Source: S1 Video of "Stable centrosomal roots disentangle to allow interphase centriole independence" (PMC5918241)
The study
The author uses live imaging, genome editing and cell fusion in cultured human cells to study rootletin, a protein of the filaments found near centrioles, and asks how these filaments are built, how they behave over time and how they relate to centriole position.

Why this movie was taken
It follows tagged rootletin after its DNA is introduced into a cell. A single Cal51 cell (human breast cancer line) was transfected with a cDNA for eGFP-rootletin, so the protein is overexpressed, not at its natural level. Green is eGFP-rootletin; no other structure is marked. Single panel; each frame is a maximum-intensity projection of a 3D confocal stack, one frame every 6 min. The file has 212 frames, some apparently repeated. No clock or scale bar is visible in the frames supplied, and the time between transfection and the first frame is not given.

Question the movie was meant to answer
After transfection, where is the eGFP-rootletin signal in the cell, and how do its shape, extent and arrangement behave over time?

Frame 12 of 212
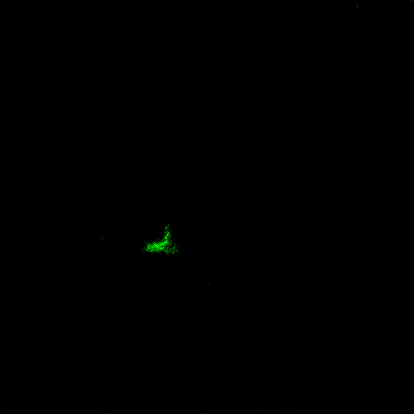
Rootletin is a long coiled-coil protein that self-associates into filaments. In work on other cells, these filaments splay from the proximal ends of centrioles, anchored through C-Nap1, and help hold an interphase cell's two centrosomes together; in ciliated cells, they bundle into the striated rootlet beneath the basal body. Kinases such as Nek2 loosen the linker before mitosis [PMC9597181]. This Cal51 cell is making eGFP-rootletin from introduced DNA, so its supply should exceed the natural one, and the experiment asks where the extra protein goes and whether it keeps building on existing filaments.

At this point the cell has little tagged protein, though its signal has roughly doubled since the first frame about 66 minutes ago. Nearly all that is detectable is already concentrated in one small assembly. Short arms project from a common base, two roughly in line and one at a steep angle, as expected if filaments or bundles share an anchoring site. That site is probably the centrosome, though without a centriole marker a self-nucleated rootletin cluster cannot be excluded. No diffuse cytoplasmic pool is visible, but more than 99% of the field is displayed as pure black, so a dilute soluble pool would be cut off; efficient capture into the assembly is plausible rather than shown. The scattered single points look like detector noise, so I would not count them as additional assembly sites.

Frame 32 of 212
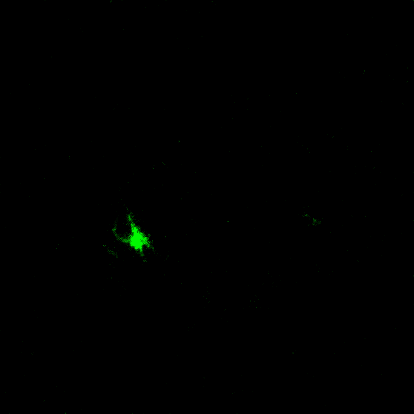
The cell is adding newly made eGFP-rootletin mainly to the assembly it already had. Over two hours the total signal about doubles, nearly all of it in that assembly, while the shared base becomes brighter and broader and thin arms lengthen from it. This fits continued expression with capture by existing filaments; a dilute soluble pool would still be lost in the black background.

The arms are not a fixed scaffold. A side arm was short and blunt at first, splayed into two prongs midway, and now includes a slender, curved fibre beside the steeper arm. Growth could account for the added length, but the changing angles suggest the filaments also bend or pivot, or that the whole assembly turns as the centrosome or cell moves.

A second, much fainter patch has emerged far from the main assembly. It recurs in about the same place through roughly the last hour while changing its tilt, so it is probably real rather than noise. It may be a separate small rootletin cluster; without a centriole marker, its origin is open.

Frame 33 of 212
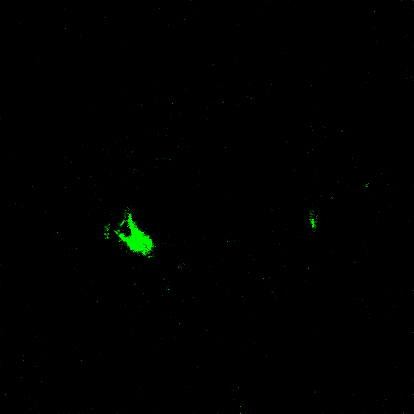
The rootletin assembly stayed anchored while its peripheral fibres rearranged within about one 6-minute step. Its dense base and the faint distant patch hold their positions, arguing against the whole assembly being carried along. The steep arm also persists, but the slender curved fibre is now a straighter, blunter prong, and a short spur leans off the steep arm toward it. Flexible bundles bending or shifting in depth could explain this, probably pushed by cytoplasmic or cytoskeletal forces; growth or disassembly is possible but not needed.

The base looks fuller, and the short projections on its opposite side run together, but this should not be read as bundling or a burst of synthesis. Total signal doubles and the background specks nearly triple in number in the same step, so the whole image has been brightened and more of the assembly is saturated. Faint fragments beside the assembly have also changed position; they may be dim fibre segments, but I cannot track them.

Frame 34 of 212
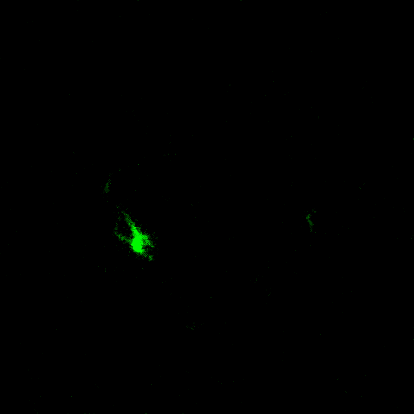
The rootletin assembly keeps its anchored core while its outer fibres continue to flex. Over about 6 minutes the dense base barely moves, but the steep arm leans toward the side arm, whose outer end now curves up as a faint fibre that almost closes a loop with it. Bending of flexible bundles is still the simplest explanation, though a crossing in projection could mimic contact.

The lower overall signal matches the dimmer background, so it is scaling rather than loss of protein: the total is back near its level two frames ago. With less saturation, a compact core stands apart from short projections on its far side, so these had not fused into one mass.

A faint streak now lies beyond the steep arm's tip, while the fragment beside the side arm is gone from its former place. It could be a detached piece that moved, or part of a dim fibre. The distant patch persists in place, strengthening the case that it is a real structure.

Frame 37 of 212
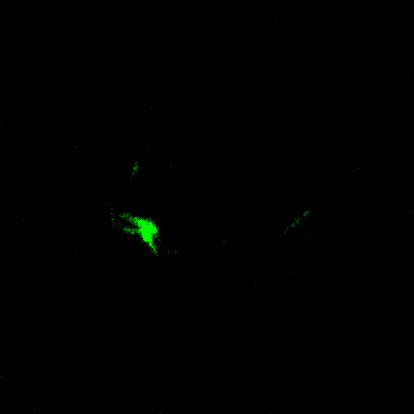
The rootletin assembly is being bent about its core rather than turned as a rigid unit. Over about 18 minutes, the steep arm and side arm first draw nearly parallel, then both swing away from their former line and separate into two prongs. The tail on the core's far side keeps roughly its old direction, leaving a clear bend at the base. The base itself has shifted by more than half its own width, mostly in the last step, so the anchor is moving as well as hinging. This suggests bundles that flex at a shared anchor, probably under cytoskeletal or cytoplasmic forces.

The distant patch now resolves as a slender fibre: it was short and bent, lay flatter, hooked, and finally straightened diagonally. Its apparent lengthening could be unfolding or a change in tilt, so growth is not required. It stays in the same neighbourhood, as a tethered filament might.

The fragment beyond the steep arm, if it is the same one, jumped away early and then lingered while changing shape, favouring a piece not fixed to the core. No diffuse pool has appeared above the black level.

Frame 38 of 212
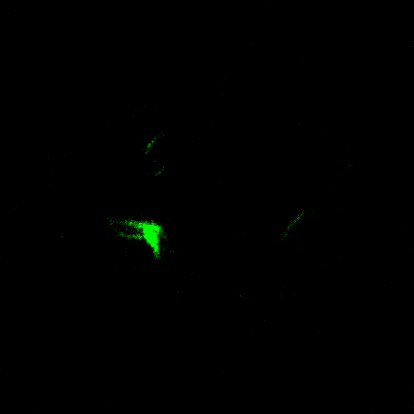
The rootletin assembly keeps flexing around its core, and its two prongs now run almost parallel, roughly at right angles to the tail. The upper prong has flattened and both reach farther out, while the core and tail shift only slightly. In the previous frame a faint strand already lay just beyond the prong tips, about where they now end. The extra reach in one 6-minute step is therefore probably bundles straightening or coming into line with dim distal fibre, rather than rapid growth.

Away from the core, the brighter fragment has probably moved several times farther than the core did and now appears as a thin arc. A second faint streak lies below it, perhaps the dim patch seen nearby before, although their identities could be confused. This unequal motion strengthens the case for pieces not rigidly tied to the core. The distant fibre, by contrast, keeps nearly the same place and tilt, so it has paused after its earlier reorientations.

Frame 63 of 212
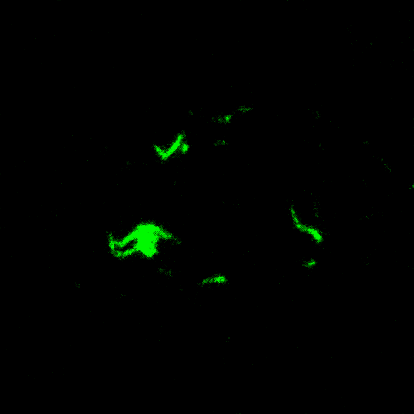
The cell now stores eGFP-rootletin at several sites as well as in the main assembly. Over 2.5 hours, total signal triples: the core and its arms thicken, and the satellite fibres go from barely visible to bright. The background stays dark, so display scaling is unlikely to explain this. Continued expression, with capture by fibres away from the core, is the likely cause. Core saturation hides how the protein is shared between sites.

Fibres also grow by joining. The fragment above the core turns from step to step as a short rod. A dimmer neighbouring piece then approaches, lies against its end, and disappears in the next frame as one longer, kinked fibre takes their place. The new fibre carries about as much signal as the two pieces together, which favours end-to-end joining over loss of the small piece, although overlap in projection could look the same at first. The distant fibre swings, straightens and bends again. A fibre below, probably the streak first seen near the distant fibre, brightens and persists.

The core stays nearby while its prongs curl and meet, fitting flexible bundles on an anchor. Together, the fibres surround a large unlabelled region, probably the nucleus.

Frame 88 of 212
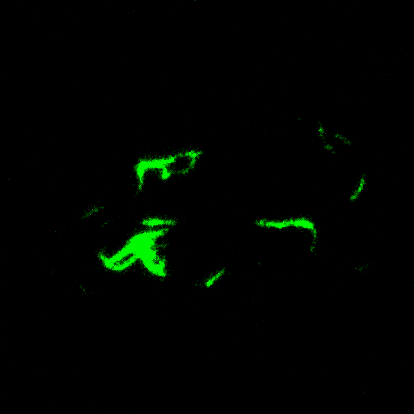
The cell's rootletin fibres are probably growing partly by joining one another, as well as by capturing new protein. Over 2.5 hours, the satellite above the core meets a chain of faint fragments at one end. They draw into a tuft, then form a loop that stays attached, while its opposite end extends a new leg. This strengthens the earlier case for joining, though overlap in depth remains possible.

The small fibres change places. Early on, the fibre below the core probably moves up beside it in one step: it vanishes from its place as a rod of similar size and brightness appears next to the core. A dimmer fragment from beneath the distant fibre then drifts across to lie below. The rod pivots around the core's edge, touches or overlaps an arm tip more than once, then lies parallel to that arm with a narrow gap. The distant fibre makes a similar brief contact: a slender rod meets its outer bend for about two frames, then comes away and turns on its own. Contact has therefore not committed these pieces to fusion.

The core's curled prongs keep their closed loop as the assembly changes shape, favouring real contact or bundling over chance crossing. Its opposite side opens into two thick arms. The distant fibre straightens, thickens and then largely holds its hooked form, while fainter fibres beyond it brighten. No diffuse pool appears above the black level.

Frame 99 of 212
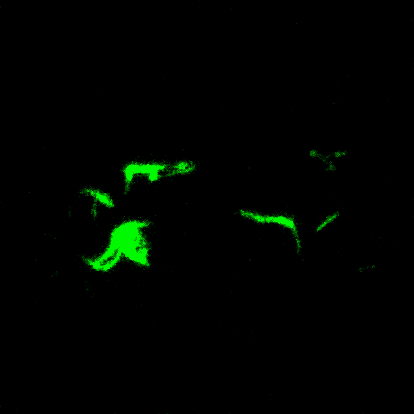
The main rootletin assembly probably gains material by capturing a whole fibre, and here the approach can be followed. Over about 66 minutes, the short fibre below the core tumbles and moves in over successive frames until it lies along the core's nearest arm. It next stands as a separate rod beside the core, then is gone as that flank fills in. So it touched, came loose once and was then probably taken up, although it could instead have passed above or below the core, and saturation prevents checking whether its signal was added.

The rod beside the core does the opposite. It first lies along an arm, swings up on the arm tip, and then is probably the rod seen separately on the core's other side. There it meets a faint fragment, lengthens, then kinks into a branched fibre, probably another joining event. So contact alone does not commit fibres to fusion.

The upper satellite's loop flattens into a thin tail and partly reopens, consistent with a flexible or tilting loop. The large fibres' modest shared shift could be cell or stage drift, but the small pieces move independently of it.

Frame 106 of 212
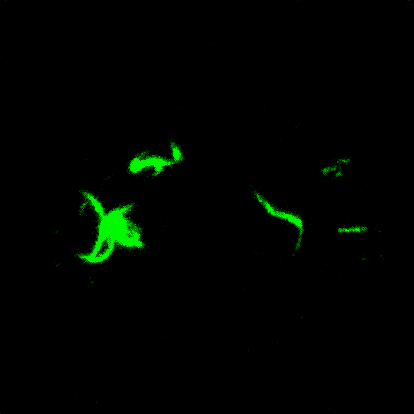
The core has probably caught another fibre. For about 36 minutes the branched fibre beside it hovers across a narrow, nearly constant gap while it flattens and tilts back. In the last step it steepens and the core shifts toward it, so that its inner end meets the core. Its faint side branch remains at the outer end, supporting its identity as the same piece rather than a newly grown arm. Flexible filaments carried together, probably by cytoskeletal or cytoplasmic forces, could then stick through rootletin self-association. One frame of contact cannot exclude depth overlap or a reversible touch, as happened before with what was probably this same fibre.

The upper satellite's looped tail narrows into a single strand and swings upright about a thin neck, so the loop probably closed up or turned edge-on. Its opposite leg folds in or tilts from view. The distant fibre's inner arm steepens, while the short piece beyond it bends, straightens and moves away, showing that nearby fibres can also separate.

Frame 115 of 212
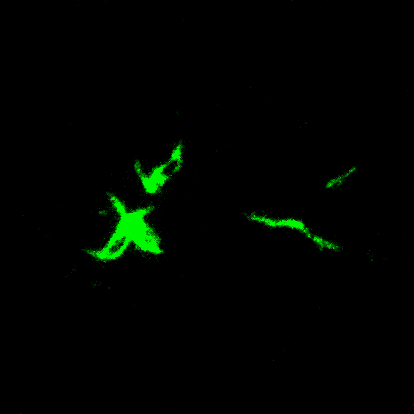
The cell's distant fibre has probably begun joining the short rod beyond it end to end. Over about 54 minutes, the rod tilts and drifts inward. In the last step, it barely moves while the fibre shifts outward, and the fibre's downward leg disappears as a thin strand spans the gap. The leg probably swung into line with the rod, letting rootletin's self-association hold them. This is a single view, so overlap in depth or another reversible contact remains possible.

The core keeps its newly docked arm through repeated bending, strengthening the case for capture, although the side branch now looks detached. In the last step, the core and upper satellite shift together more than the outer pieces, so stage drift alone cannot explain the motion.

The satellite's raised leg reappears and its tail reopens into a loop, so the loop had probably turned edge-on rather than closed. Its thick end tips closer to the core without touching. Farther out, a branched cluster draws into one rod, probably by bundling or a change in tilt.

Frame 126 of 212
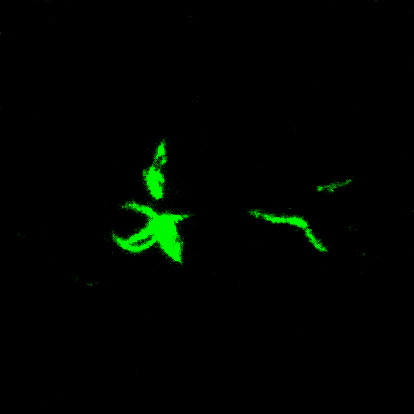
The core is probably being pulled or pushed sideways under the upper satellite, its arms bending as it goes. Over about 66 minutes, most of its displacement comes in the second half, while the satellite's thick body and the distant fibre move little, so stage drift cannot explain it. The upper arm swings outward and flattens, and the looped arm's tip curls upward, as flexible bundles might when their base moves against cytoplasmic resistance. Active forces on the arms themselves remain possible.

The side branch, which I had called detached, lingers beside the upper arm until that arm bends onto it; the arm then ends in one longer curve. It has probably been captured, though overlap is possible.

The distant fibre's end-to-end joint survives repeated views and now bends sharply, with the thin bridge filled in. This favours a lasting but flexible union. By contrast, the satellite turns upright and its raised leg folds against its body, yet its tip still stops just short of the core.

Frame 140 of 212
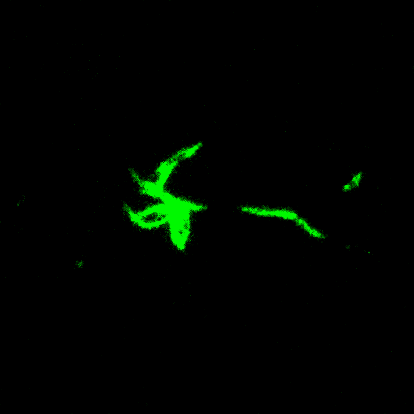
The cell's two largest rootletin assemblies have probably joined, after the upper satellite had stayed just short of the core for many frames. Over 84 minutes, the satellite first opens into a V as its folded leg swings out. Its base then meets the core's upper arm partway along, rather than the core itself. The contact comes within the first 20 minutes or so and persists in every later view, even as the satellite's outer half bends sharply over toward the distant fibre near the end. An attachment that survives such bending favours real binding, probably through rootletin self-association, over chance overlap in depth. The prong beyond the junction could be the arm's tip, the satellite's leg, or both bundled together.

The satellite's thick body becomes slimmer, so it has probably unfolded or turned rather than lost protein. The core's tail often shows a dimmer, mottled interior, as if its strands enclose a gap. The distant fibre keeps its end-to-end joint while its kink opens, supporting a durable, flexible union. Its gap from the core narrows, but they remain separate. The extra rootletin is thus becoming concentrated in fewer, larger networks.

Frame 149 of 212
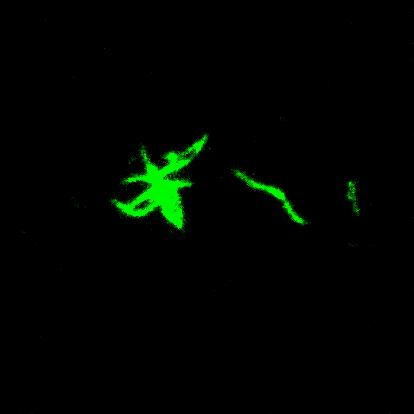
The satellite's union with the core is holding and tightening. Over 54 minutes, the stretch of core arm between them shortens until the junction sits almost on the core, while the satellite straightens from its sharp bend into a diagonal arm. Folding or sideways zippering of the bundles could draw them together, though a tilt in depth would also shorten that stretch. A narrow slit opens along the satellite, so it is probably two or more strands that can partly separate while staying joined.

The prong beyond the junction resolves into two, one flat and one finally upright. This fits arm tip and satellite leg having been bundled together, but a faint strand appears there first, so capture of a dim fibre is equally possible.

The distant fibre keeps its end-to-end joint as it tilts and its kink opens, then partly sharpens again. It shares some of the core's shift, so drift may contribute, yet its gap from the core widens and narrows from frame to frame, so the earlier narrowing was not steady approach. The small outer piece moves the other way, bending and turning upright on its own.

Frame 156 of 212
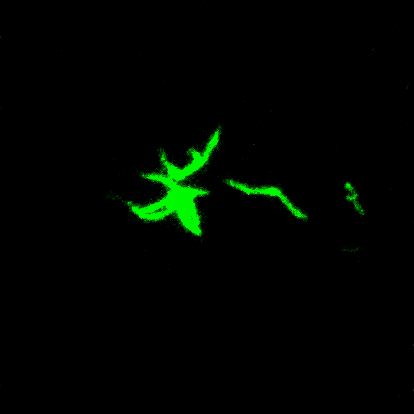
The satellite is staying bound to the core, but its attachment flexes rather than steadily tightening. Over 42 minutes, a narrow neck opens between the core and the satellite's junction, so the earlier shortening was at least partly reversible bending or tilt, not zippering that locked in place. The joint survives as the satellite curves upright, supporting a lasting, pliable bond.

Strands within the bundles seem to pack together. The satellite's slit closes late in the interval, and the looped arm's opening narrows until its strands run nearly parallel. Lateral rootletin self-association could do this, though rotation in depth would look similar.

The core shifts gradually toward the distant fibre, whose outer end barely moves, so stage drift is not enough. That fibre's inner half swings flatter in the last two steps, sharpening its kink, and its end now lies much closer to a core arm without touching. Beyond it, the small outer piece tilts and kinks independently.

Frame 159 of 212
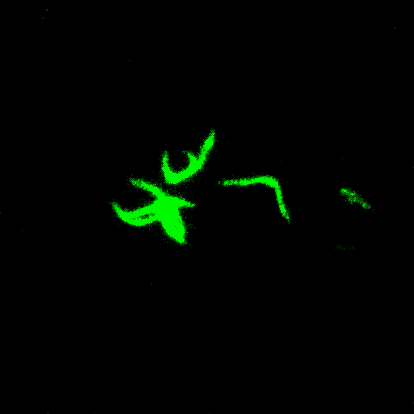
The upper satellite has come off the core, so their union, which held for nearly three hours, was reversible, and my earlier reading of a lasting bond was too strong. Within 18 minutes, the broad junction first thins to a few faint strands between the satellite's base and the core's arm. The two then barely abut, and finally a clear dark gap separates them. Strands thinning before release suggest a real attachment peeling apart, though overlap in depth could have exaggerated the contact. The neck noted earlier may have been its first loosening. In other cells, rootletin filaments are thought to hold together through many low-affinity interactions [PMC9597181], which would allow such gradual release.

The core moves away from both the satellite and the distant fibre, while the satellite shifts much less, so unequal forces probably strained the joint. The parting also sorts the two prongs: the flat one leaves with the core as its arm, and the upright one stays as the satellite's leg.

The distant fibre's outer half swings steeply down, sharpening its kink to nearly a right angle, yet its end-to-end joint holds.

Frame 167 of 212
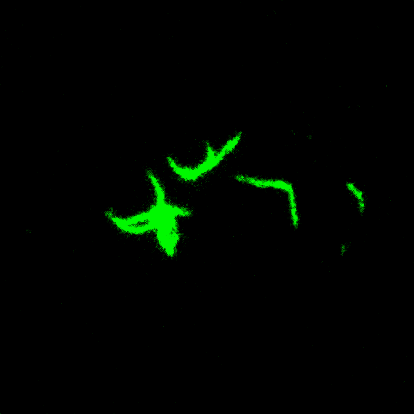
The parted satellite and core are staying separate, so release was a real detachment rather than a momentary gap. Over 48 minutes, the satellite and the distant fibre both shift outward, mostly in the second half, while the core edges the other way and the outermost rod turns and bends almost in place. Stage drift alone cannot do this. Local cytoplasmic flow, cytoskeletal forces or a change in nuclear shape could carry neighbouring fibres together, though none is labelled here.

Freed of the satellite, the core's upper arm swings up from a flat slant, dips back midway, and ends nearly upright. The looped arm keeps much the same direction, so the upper arm is hinging at its base rather than turning with the whole core. The looped arm's slit closes from view for about a frame and then reopens, so its strands can lie together without staying zipped. The satellite's leg splays outward and its curve flattens, but leg and inner spur remain attached. The distant fibre's kink opens midway and then sharpens again without breaking. Rootletin thus seems to hold together better within these fibres than at the lost contact between assemblies.

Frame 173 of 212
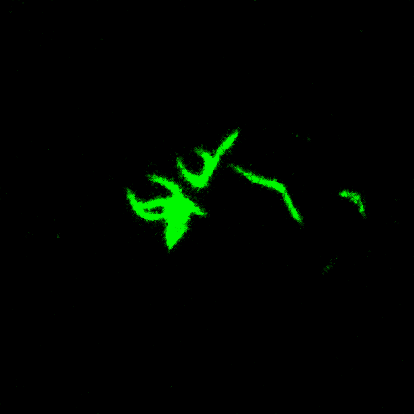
The core is swinging back toward the satellite, so the two are closer again but have not clearly rejoined: a thin gap remains, with only faint haze in it. Over 36 minutes, the core's main body shifts toward the distant fibre, while the tips of its upper arm and tail hardly move. The tail therefore tilts, and the upper arm folds from nearly upright into a curved slant, mostly in the last two steps. This fits a base being pulled or pushed while its flexible ends are held or dragged by surrounding cytoplasm, though neither motor nor tether is labelled. The looped arm's tip also curls upward, but its slit persists.

The satellite bends in a similar way: its outer tip stays put while its base moves toward the core, narrowing the V with its leg. The distant fibre's kink opens, briefly sharpens, then opens again without breaking. Close approach does not guarantee binding, in keeping with the earlier reversible contacts, although depth separation could make these assemblies seem closer than they are.

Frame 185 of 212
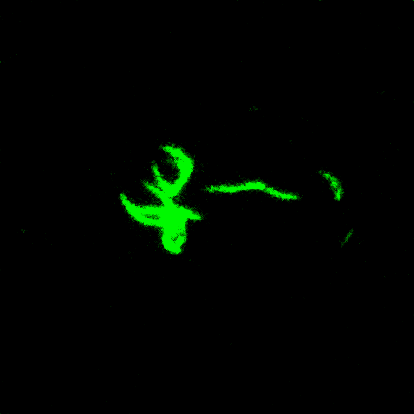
The upper satellite has probably reattached to the core, so the contact between these assemblies can be lost and re-formed. Over 72 minutes the satellite's base closes the gap, mostly by its own movement since the core shifts little. For the first half hour the contact is faint and comes and goes between frames. From about midway it becomes a bright bridge at the root of the core's upper arm, drawn into a short neck in the later views. Loose touches that give way to a firm one fit rootletin self-association building up, but overlap in depth remains possible, and the last union eventually failed.

Meanwhile the satellite's outer half bends progressively from a straight rod into a hook, and its inner spur folds against it, while its leg persists. The distant fibre's inner end touches the satellite for about three frames, then separates; its kink sharpens briefly and then opens to a shallow bend. Its end-to-end joint still holds, again outlasting contacts between assemblies.

The core's tail becomes blunter and shows clearly the dimmer, mottled interior that has come and gone before. Its strands may be splaying or looping around a gap, though a change in tilt could look similar.

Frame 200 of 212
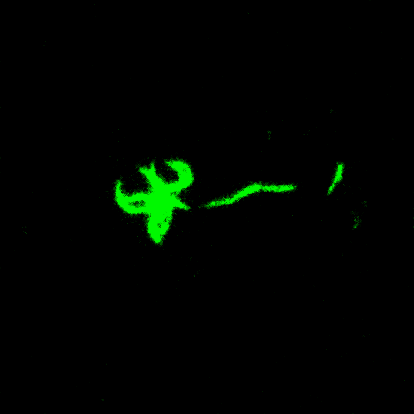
The satellite's renewed union with the core has probably become firmer. Over 90 minutes, the short neck broadens early into a thick shared base, then survives strong bending. The satellite's outer half unfolds from its hook into a nearly straight arm, then curls back over the last few steps. Flexible bundles strained by cytoplasmic or cytoskeletal forces could do this, though a broader joint may also reflect tilt, and the previous union eventually failed.

Beside the joint, the two slender prongs shorten and merge at their bases into one stout stalk with a forked tip, probably by lateral bundling. The looped arm curls further but keeps its slit. The tail tapers again, yet its mottled interior persists, so that interior does not depend on the blunt shape.

The distant fibre's inner end swings down to face a core arm. The gap between them first widens, then narrows to as little as half its starting width before opening a little, without contact. The fibre's outer half levels without breaking the joint. The outer rod briefly lies almost end to end with it, then pivots away: alignment and proximity alone do not ensure joining.

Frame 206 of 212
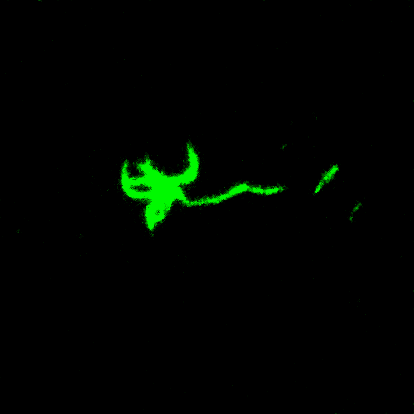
The core has probably captured the distant fibre end to end, so nearly all the bright rootletin, over nine-tenths of the signal, now forms one continuous network. Over 36 minutes, the fibre slides inward with its kink largely preserved, closing the narrow gap to the core arm within two steps. The arm tip moves much less, so the fibre was carried in rather than bridged by growth, probably by cytoplasmic or cytoskeletal forces. The joint then persists in every view while its angle sharpens and relaxes, although it is the dimmest part of the link. This favours rootletin self-association over chance overlap, but the satellite's first union lasted longer and still failed.

The satellite's hook unfolds early into an upright arm, and its broad joint to the core holds, strengthening the case for firm reattachment. The looped arm's slit and the tail's mottled interior also persist, so bundling has not erased the internal gaps. Farther out, the small rod tilts and briefly bends but remains separate, and the dim fragment beyond it again appears as a slender fibre, as it did earlier.

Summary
The cell stores newly made eGFP-rootletin in filaments; no diffuse pool is visible, though the black background would hide a dilute one. By frame 12 (1.1 h after the first frame), nearly all detectable protein sits in one small, branched assembly, probably at the centrosome. By frame 38 (3.7 h) that core is brighter, with longer arms, and faint satellite fibres lie apart from it. By frame 63 (6.2 h) the satellites are bright too, so protein is captured at several sites. Total signal rises at least 15-fold from frame 12 to 88, then only slowly, although saturation hides part of the later gain. The fibres bend, pivot and move unequally, probably under cytoskeletal or cytoplasmic forces, and enlarge partly by joining. The distant fibre gains a lasting end-to-end joint at frame 115 (11.4 h). The upper satellite joins the core by frame 129 (12.8 h), detaches by frame 159 (15.8 h), touches it on and off, and is firmly linked again from frame 179 (17.8 h). The distant fibre joins the core at frame 202 (20.1 h) and stays joined to the last image (frame 211, 21 h), so most signal forms one network, probably through rootletin self-association.

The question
EGFP-rootletin appears first as one compact, branched focus (frame 12), then also as separate fibres several core-widths away (frames 38 and 63). The core thickens and extends flexible arms, while satellites brighten, lengthen, bend and reshape (frames 63–115). Their arrangement is never fixed: fibres touch, join, part and rejoin (95–97, 129, 159, 179), ending in one large network plus small outer pieces (206). The movie answers clearly how shape, extent and arrangement behave in this overexpressing cell. It answers location only partly: without centriole, nuclear or membrane markers, the centrosomal core and perinuclear placement are inferences. Companion movies from the study support the first: tagged rootletin from the edited gene forms one or two compact, spiky tufts beside the NEDD1-marked centrosome. Core saturation prevents measuring its growth, and projection leaves contacts uncertain.

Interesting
1. Contacts differ in durability. The distant fibre's end-to-end joint survives sharp bending for over nine hours, while the satellite's first union with the core fails after nearly three, and several brief touches never hold. Rootletin filaments are thought to cohere through many low-affinity interactions [PMC9597181], so bond geometry, number of filaments or load might set strength. I am fairly confident of the difference, less of its cause. Full 3D super-resolution imaging, photoconversion of one fibre and laser cutting could test it.

2. Satellites brighten away from the core. An unsaturated outer rod about doubles its signal between frames 116 and 186 while visibly separate, so capture does not need contact with the core. The companion movies at natural expression level show no comparable satellites in the frames I compared, which points to excess protein. Full-length rootletin introduced into COS7 cells also assembles striated filaments [PMC5216331]. Excess might nucleate filaments without a centriole, or enlarge pieces shed from the core; the origin is unknown. Centrin and C-Nap1 markers, lower expression and C-Nap1 or centriole removal would help.

3. Neighbouring fibres move by different amounts, and arms bend while bases shift. This suggests local forces on pliable bundles, perhaps from microtubules, motors or nuclear movement. I am confident of unequal motion, unsure of its source. Labelling microtubules and nucleus, then acutely inhibiting dynein, microtubules or actin, would separate these causes.

